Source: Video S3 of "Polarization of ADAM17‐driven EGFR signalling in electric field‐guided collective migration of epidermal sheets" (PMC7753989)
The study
The authors grow the human keratinocyte line HaCaT as monolayers, apply direct-current electric fields of wound-like strength in an electrotaxis chamber, film the cells by time-lapse, and test what ADAM17, a membrane sheddase, and EGFR signalling do in their movement.

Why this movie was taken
It compares a monolayer without drug and one pretreated with TAPI-2, an ADAM17 inhibitor (used at 40 µM). Left panel: control. Right panel: TAPI-2. Both are labelled 100 mV/mm; the white arrow under each label runs from + (anode, left) to - (cathode, right). The images are greyscale transmitted light with no fluorescent marker. The red lines and blue arrowheads are overlays, apparently tracks of selected cells; the paper does not explain them. The methods give one image every 5 min for 6 h; no clock is printed. The white scale bars carry no value; the matching figure uses 50 µm. The first and last usable frames look the same, so the file may open on a late image or loop.

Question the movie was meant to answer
Does blocking ADAM17 activity change how cells of the sheet move in an electric field, in direction or speed?

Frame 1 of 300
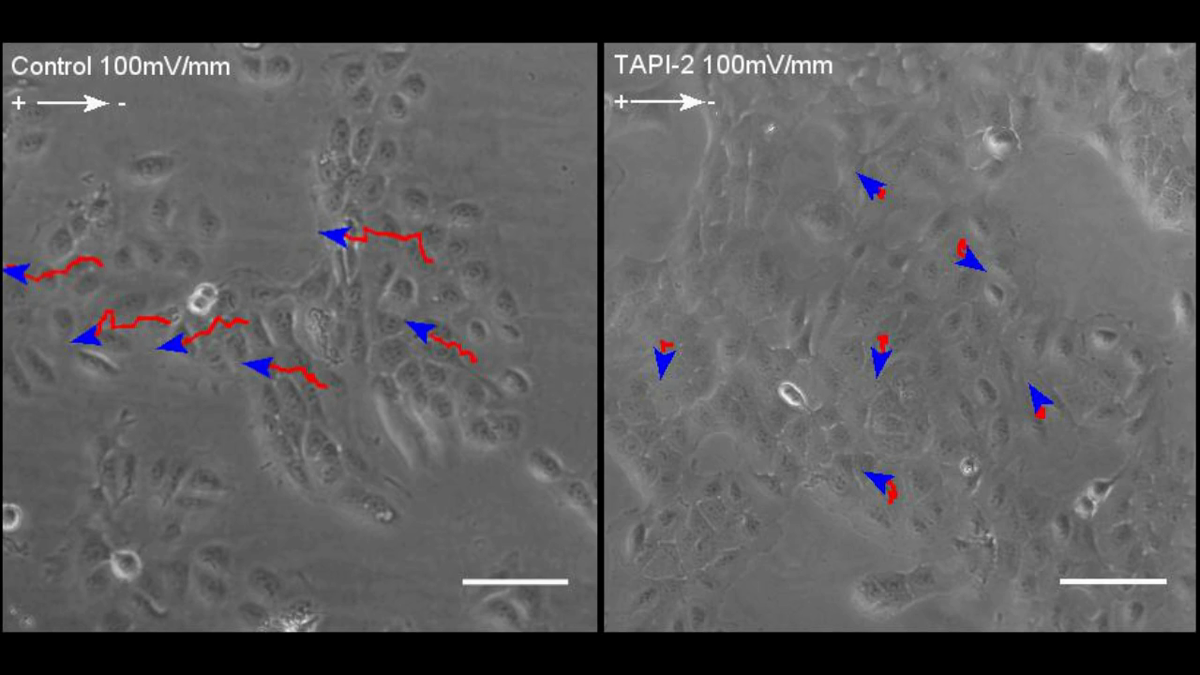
HaCaT keratinocytes are skin epithelial cells that crawl by pushing out actin-rich lamellipodia and pulling on the substrate, while cell-cell junctions tie them to their neighbours. Wounded epithelium generates a direct-current field, and keratinocytes can use such a field to bias where they protrude. In other work, ADAM17 cuts membrane-anchored EGFR ligands such as HB-EGF and amphiregulin free, and the EGFR they activate drives motility through ERK, PI3K and Rac. TAPI-2 blocks that shedding, though as a hydroxamate it also hits other metalloproteinases, so any effect is not strictly ADAM17's alone.

This opening image probably shows a late state, since the tracks are already drawn. If the lines are the cells' paths and the arrowheads, which extend beyond the line ends, only give the heading, all six tracked control cells moved toward the anode, by roughly 25-45 µm if the bar is 50 µm. Their shared direction, despite zigzags, suggests a common cue acting on noisy crawling. The TAPI-2 tracks are only a fraction as long and point in different directions, which suggests that both net movement and alignment are lost. Those cells remain spread and attached in a more continuous sheet, so general toxicity is not obvious; the control cells sit in looser groups with gaps, a density difference that could also affect movement. The few bright, rounded cells may be dividing or detaching.

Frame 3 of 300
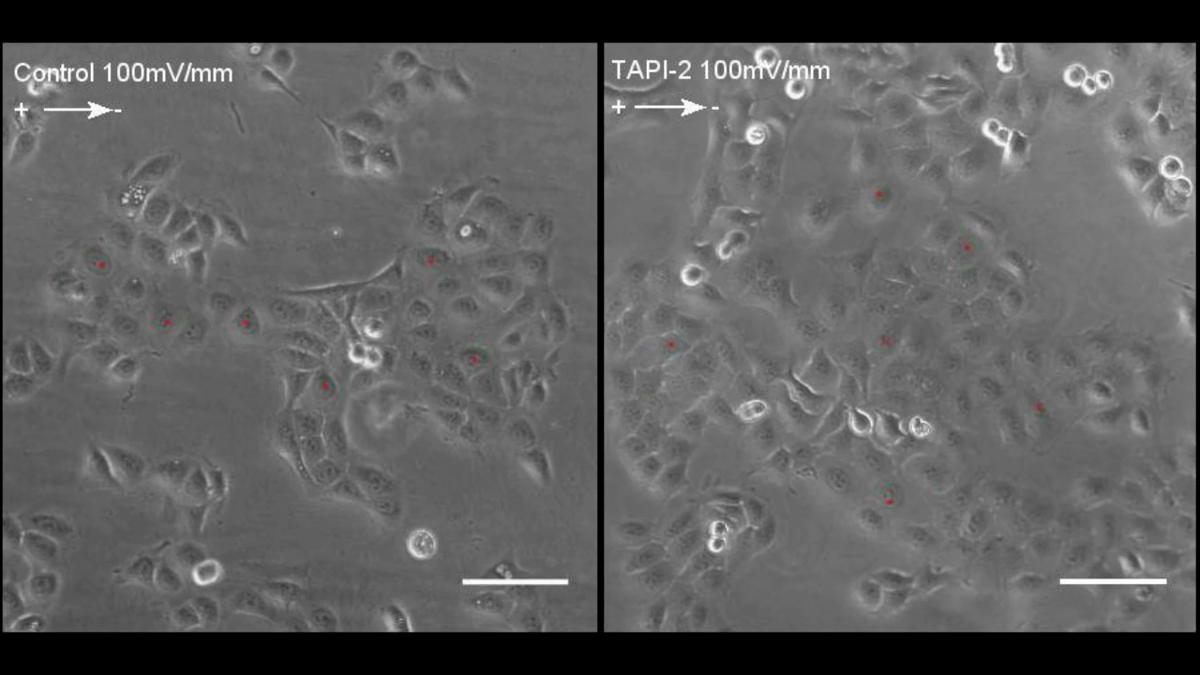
The system is now at or near the start of field exposure, before the tracked cells have made appreciable progress, so this jump is a return to the beginning rather than a biological event. The six marked control keratinocytes sit at the cathode-side ends of their later tracks. This supports the earlier reading that they move toward the anode. In other work HaCaT sheets also go to the anode (PMC10365154), whereas human keratinocytes in another study went to the cathode (PMC10349865), so the direction seems to depend on the cells used. The TAPI-2 cells sit close to where their short tracks finish.

Control cells begin as compact, often angular cells in joined islands, and by the late image many look flatter or more drawn out, as expected of cells remodelling their actin and adhesions. The TAPI-2 sheet starts with many rounded, phase-bright cells, some paired and probably dividing. Far fewer remain late, when the sheet looks flatter, so the inhibitor probably spares spreading. Its denser packing is already present here and could itself restrain migration.

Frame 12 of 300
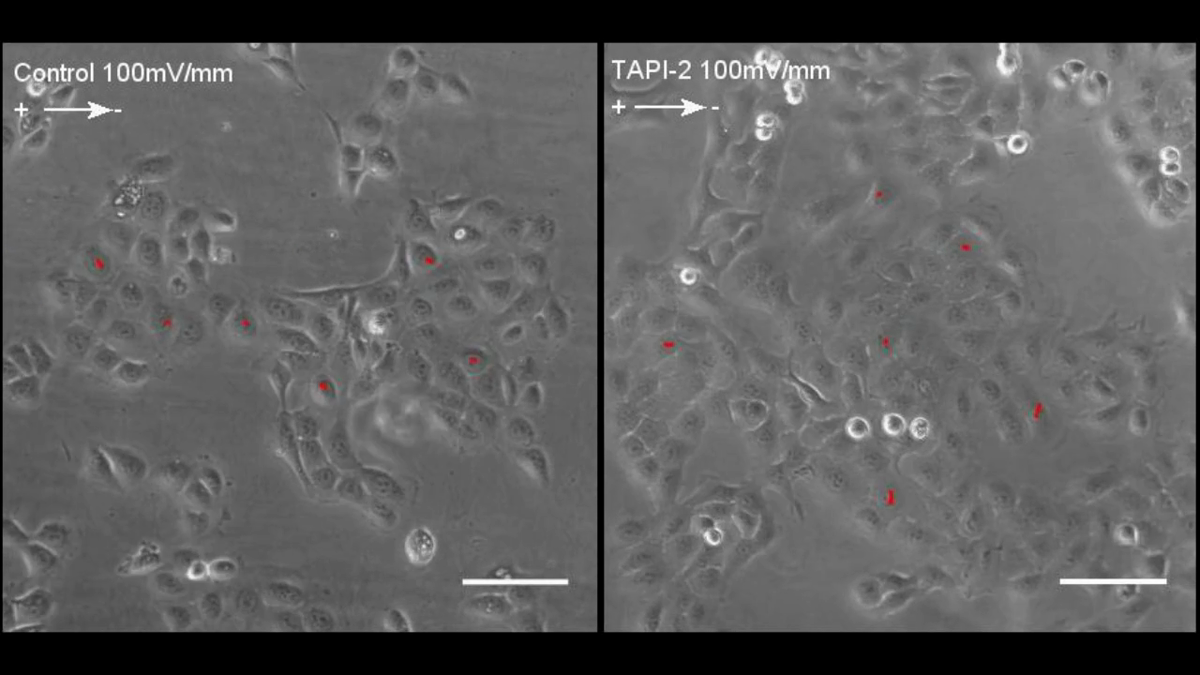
A minority of the HaCaT cells in both sheets is dividing, while directed migration has barely begun. The tracked cells in both conditions have moved only a few micrometres at most (taking the bar as 50 µm). Several controls edge toward the anode, but two TAPI-2 cells do too, so drug and control cannot yet be separated. A lag fits cells that must first polarise their actin and signalling to the field.

In the TAPI-2 sheet, a rounded cell with a bar-like metaphase plate splits into two daughters, while two angular neighbours pull in and become round, probably entering mitosis. A bright, rounded pair near the anode-side edge flattens back into the sheet. A control cell also divides. This settles part of the earlier uncertainty: several bright, rounded cells are mitotic rather than detaching. Rounding, cytokinesis and re-spreading therefore still work under TAPI-2, so any later migration defect is unlikely to reflect a general failure of actomyosin or adhesion.

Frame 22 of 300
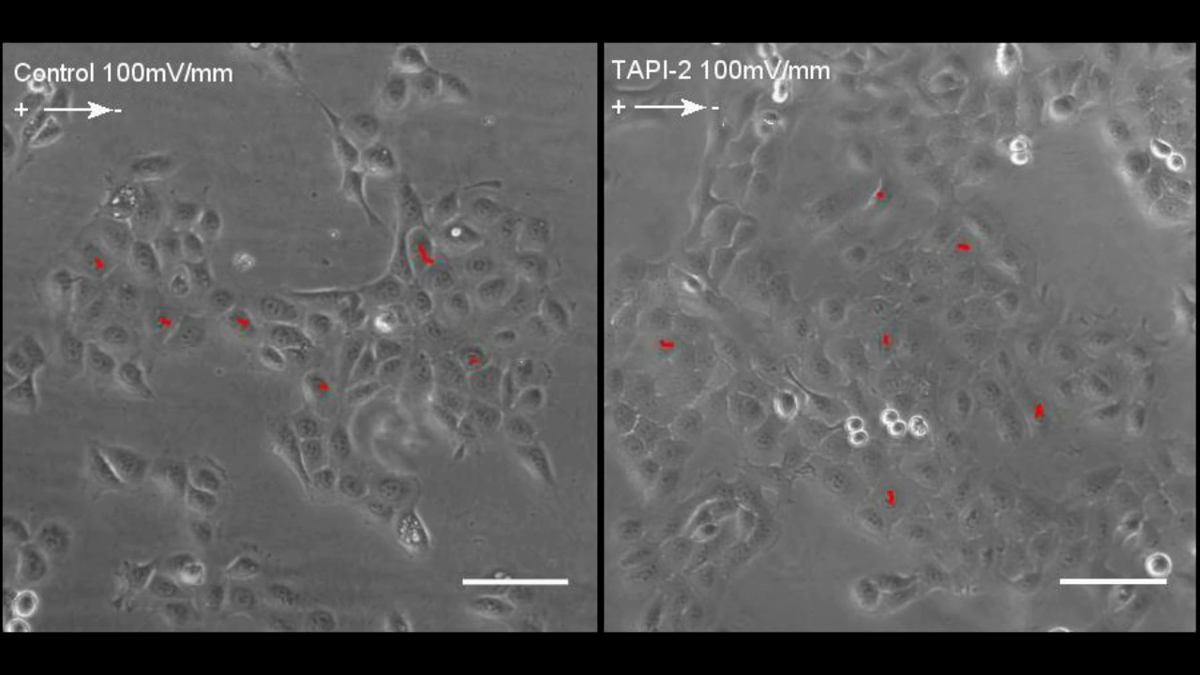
The TAPI-2 sheet continues dividing, while the control cells start to rearrange more visibly than they migrate. At least three rounded TAPI-2 cells cleave: two in the central row and one near the cathode-side gap. Another rounded cell at the anode side flattens to a spindle, and fresh cells round up. Entry, furrowing and re-spreading therefore continue under the drug, as expected if RhoA-driven cortical contraction is still available.

In the control, slender cells at the centre of the island extend, retract and broaden, and the granular, rounded cell at its lower tip elongates against its neighbours. This fits protrusions and contacts being rebuilt, probably before sustained movement. The tracked cell beside the long stretched cell moves farthest, about 7 µm if the bar is 50 µm, obliquely and mostly across the field, with a smaller part toward the anode; the other five move about 2 µm or less.

TAPI-2 tracks are similarly short, two of them also shifting slightly anodally, so a drug effect on direction cannot yet be claimed.

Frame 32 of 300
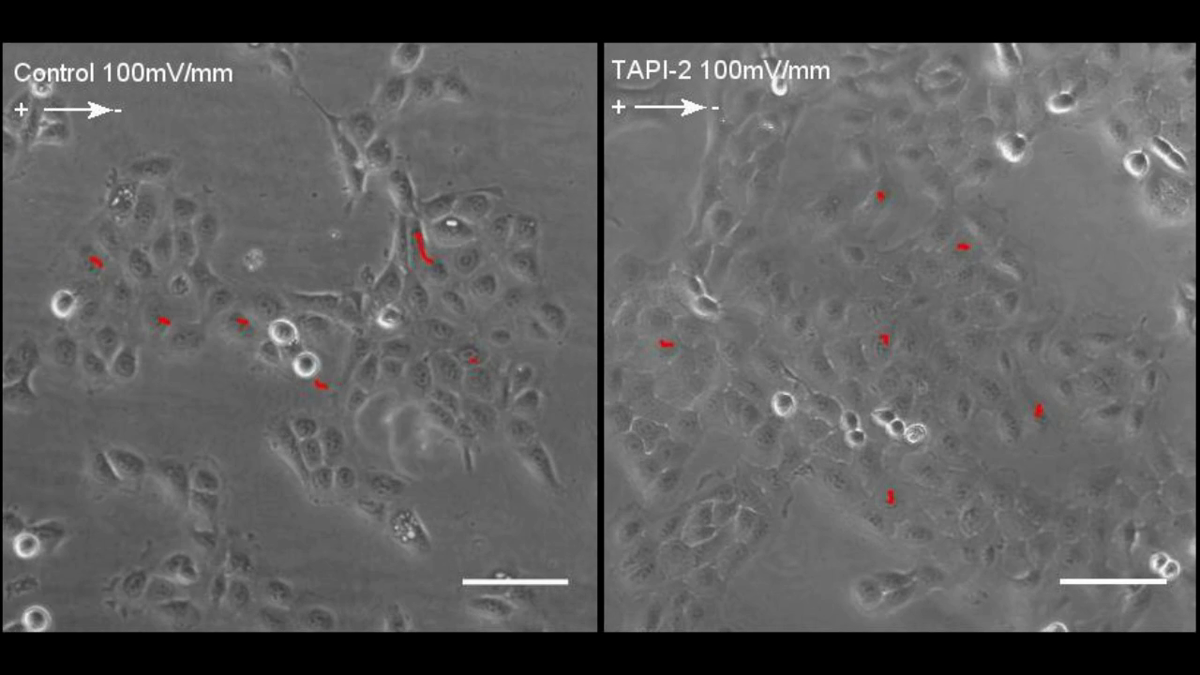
Several control HaCaT cells now appear to enter mitosis while the tracked population still barely migrates. Cells at the anode-side edge, along the island's lower margin and in the cluster below go from flat to bright and spherical, probably as RhoA-driven cortical tension and rising pressure replace focal adhesions. None has cleaved, so transient detachment remains possible. One is the tracked cell on the lower margin: its body draws up beside a rounding neighbour, about 10 µm (50 µm bar assumed), ahead of its drawn track. That is probably loosened adhesion and pull from remaining contacts, so it should not count as electrotaxis.

The tracked cell beside the stretched cell has now travelled about 15 µm net, nearly twice as far across the field as toward the anode, so it is motile but poorly aligned. Other tracks hardly lengthen.

Under TAPI-2, a rounded cell near the lower cathode-side edge divides and paired daughters begin to reshape, but tracked cells stay almost still. The doublet on the anode-side margin of the cathode-side gap kept a furrow for about 15-20 min but now looks like one raised body, so its cytokinesis may have failed, unless one daughter lies over the other.

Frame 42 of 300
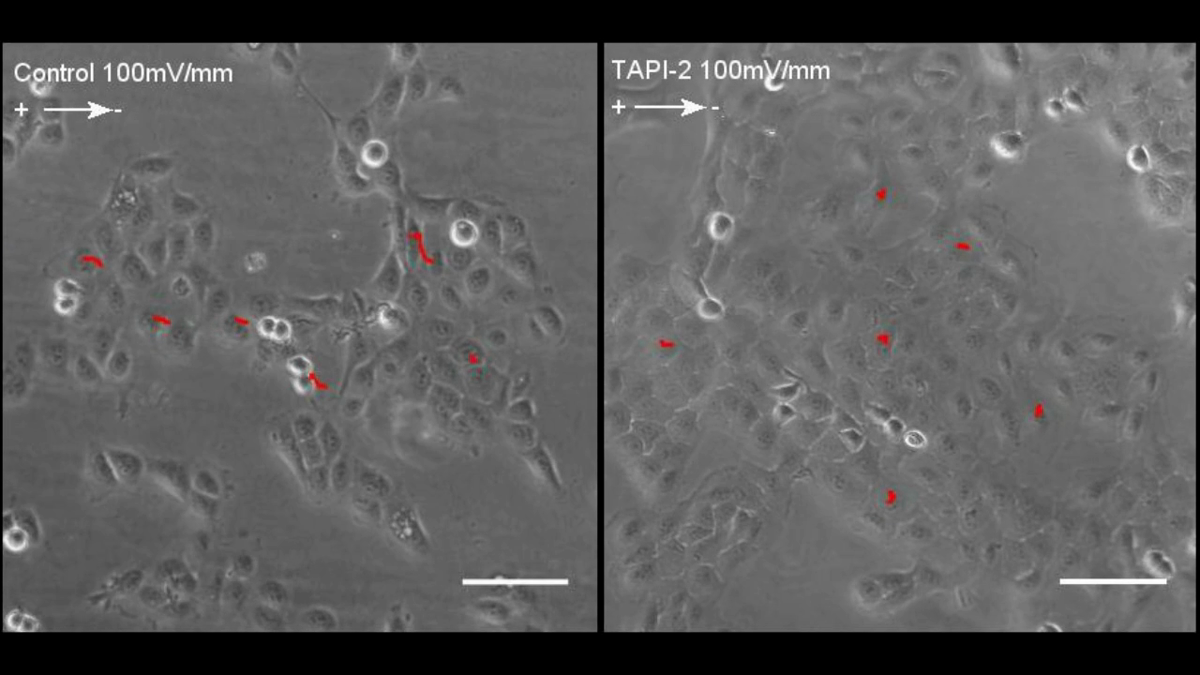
Control HaCaT cells are now completing division, while field-directed migration remains slight. At least four rounded cells, at the anode-side edge, the lower island margin (two) and the bottom anode-side corner, pinch into doublets, most likely by RhoA-driven ring contraction after chromosome separation. This rules out the detachment I left open for them. Two pairs lie across the field and two roughly along it, so these few show no common division axis. A broad cell inside the cathode-side part of the island and one at the top of the strand also round up, probably entering mitosis.

One of the lower-margin pairs is the tracked cell itself: its track bends to follow the rounded body just before the furrow forms, so several micrometres of its length reflect mitotic displacement rather than crawling. The anode-most tracked cell gains about 4 µm anodally (50 µm bar assumed), with smaller gains elsewhere.

Under TAPI-2, at least two cells cleave, one in the central row and one at the margin of the cathode-side gap, and daughters in the row already re-spread, while another cell rounds up. Its tracks barely lengthen; a migration difference is emerging at most.

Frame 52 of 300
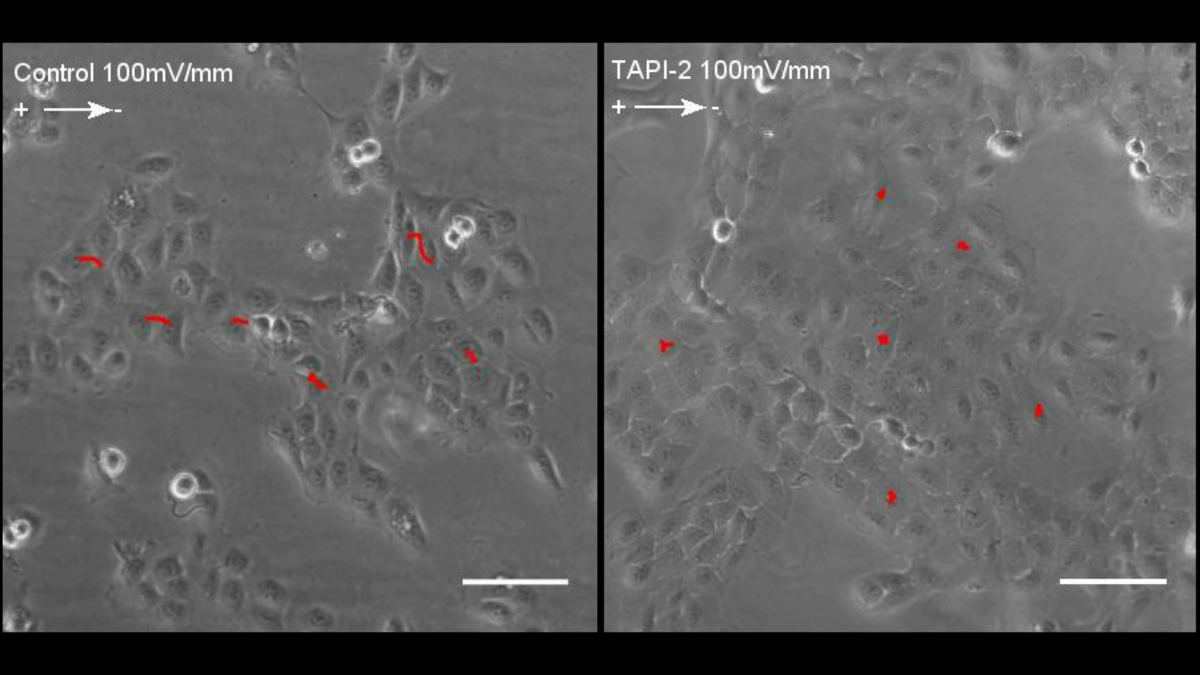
The control HaCaT cells are leaving mitosis in some places and entering it in others, while a weak anodal drift becomes clearer. The anode-edge daughters flatten back into the sheet and the lower-margin pairs are re-spreading, presumably as cortical tension falls and integrin adhesions and Rac-driven protrusions return. The rounded cells at the top of the strand and in the cathode-side part of the island cleave, while two cells in the small cluster below round up in turn.

The second tracked cell from the anode-side edge gains about 4 µm anodally (50 µm bar assumed); others gain about 1-3 µm, and the lower-margin cell, now one of two re-spreading daughters, makes little net progress. The early lag may be ending, though neighbours dividing and re-spreading could still nudge cells.

Under TAPI-2, several pairs flatten and a rounded cell on the cathode-side margin of the gap cleaves. The cell on the opposite, anode-side margin, whose furrow disappeared, is still a single raised body, so it neither divides again nor re-spreads. The tracked cells only jitter. Since spreading works in most of the sheet, directed crawling looks more affected than adhesion, but dense packing remains an alternative.

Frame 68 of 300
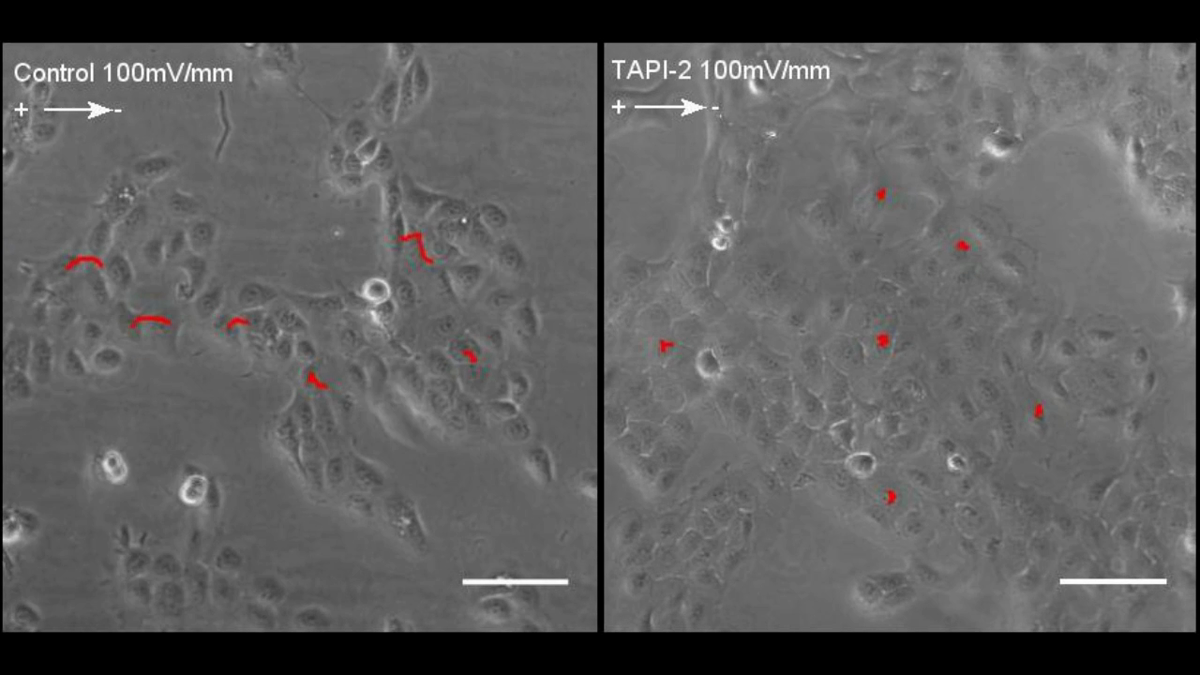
The anode-side control HaCaT cells are now migrating more persistently, so the early lag does seem to be ending there. The two anode-most tracked cells gain about 5-6 µm anodally (50 µm bar assumed), and the cell beside the strand turns from its cross-field path and gains about 4 µm anodally. The other three barely advance. Response to the field is therefore uneven, perhaps because local adhesion and crowding limit which protrusions become traction.

Mitosis continues alongside. The control daughters at the top of the strand and in the cathode-side island flatten, both rounded cells in the small cluster below cleave, and the triangular cell at the strand's base abruptly rounds up.

Under TAPI-2, the long-rounded cell at the anode-side strand finally cleaves and others round up nearby, yet tracks barely lengthen. The pair on the cathode-side margin of the gap dims and flattens step by step against its neighbours, so these daughters re-spread rather than detach. Cycling and spreading without translocation strengthen the case for a selective motility defect, though packing remains a confounder.

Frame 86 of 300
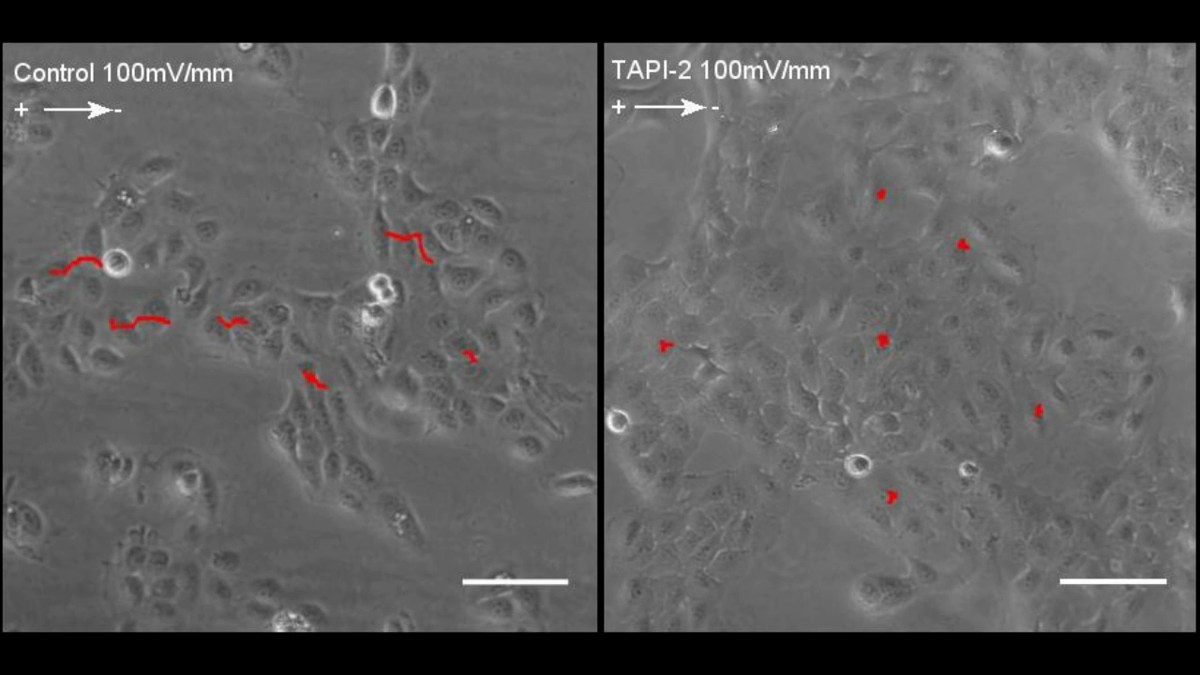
Most tracked control HaCaT cells now advance toward the anode, so the field response spreads beyond the anode-side pair. Those two gain about 8-9 µm (50 µm bar assumed) before slowing, the third cell turns anodally and gains about 5 µm, and the cell beside the strand gains about 7 µm toward open space. The lower-margin cell gains little and the cathode-side one almost nothing. Protrusion is probably biased anodally in most cells, with local crowding and contacts limiting traction.

A control cell just behind the anode-most tracked cell rounds up only after most of that advance, so its rounding cannot explain it. The strand-base cell cleaves, the pairs in the lower cluster re-spread, and another cell rounds up in the strand.

Under TAPI-2, a rounded anode-side cell cleaves and its daughters quickly flatten into angular, spreading cells, while another rounds up at the edge. Its tracks remain essentially unchanged: the drug-treated cells remodel their shape without translocating. Packing is still an alternative.

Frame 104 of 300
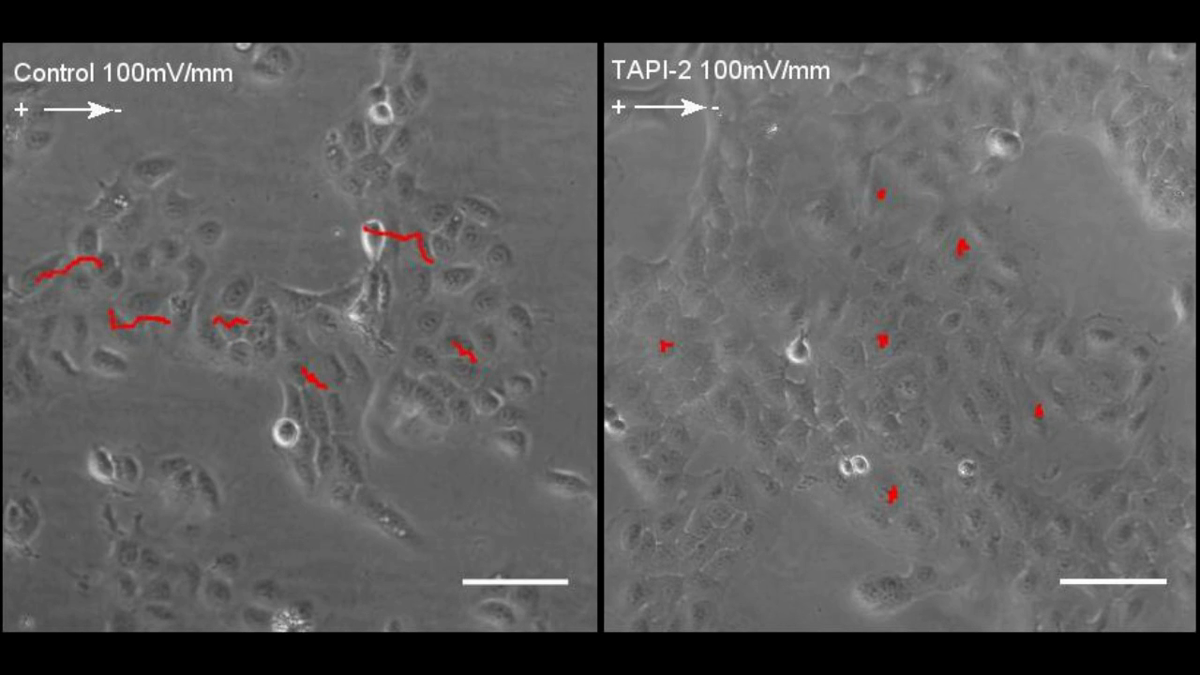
The control HaCaT cells keep drifting toward the anode, though each moves in bursts. The anode-most tracked cell gains about 7 µm anodally (50 µm bar assumed), and the cell beside the strand about 10 µm. The cell at that track's end rounds up only after most of this advance, so mitotic rounding does not explain it. The cathode-side cell, nearly static before, now moves about 7 µm obliquely toward the anode, so it was probably delayed rather than unresponsive. The second tracked cell turns across the field; the other two barely advance, so steering remains intermittent.

The rounded cell behind the anode-most one cleaves and its daughters quickly flatten; the strand-base pair elongates, and the cell at the strand's top divides.

Under TAPI-2, an edge cell and another low in the sheet cleave while a central cell rounds up, yet the tracks only jitter. Cytokinesis persists without translocation, so the motility contrast strengthens, although packing remains an alternative.

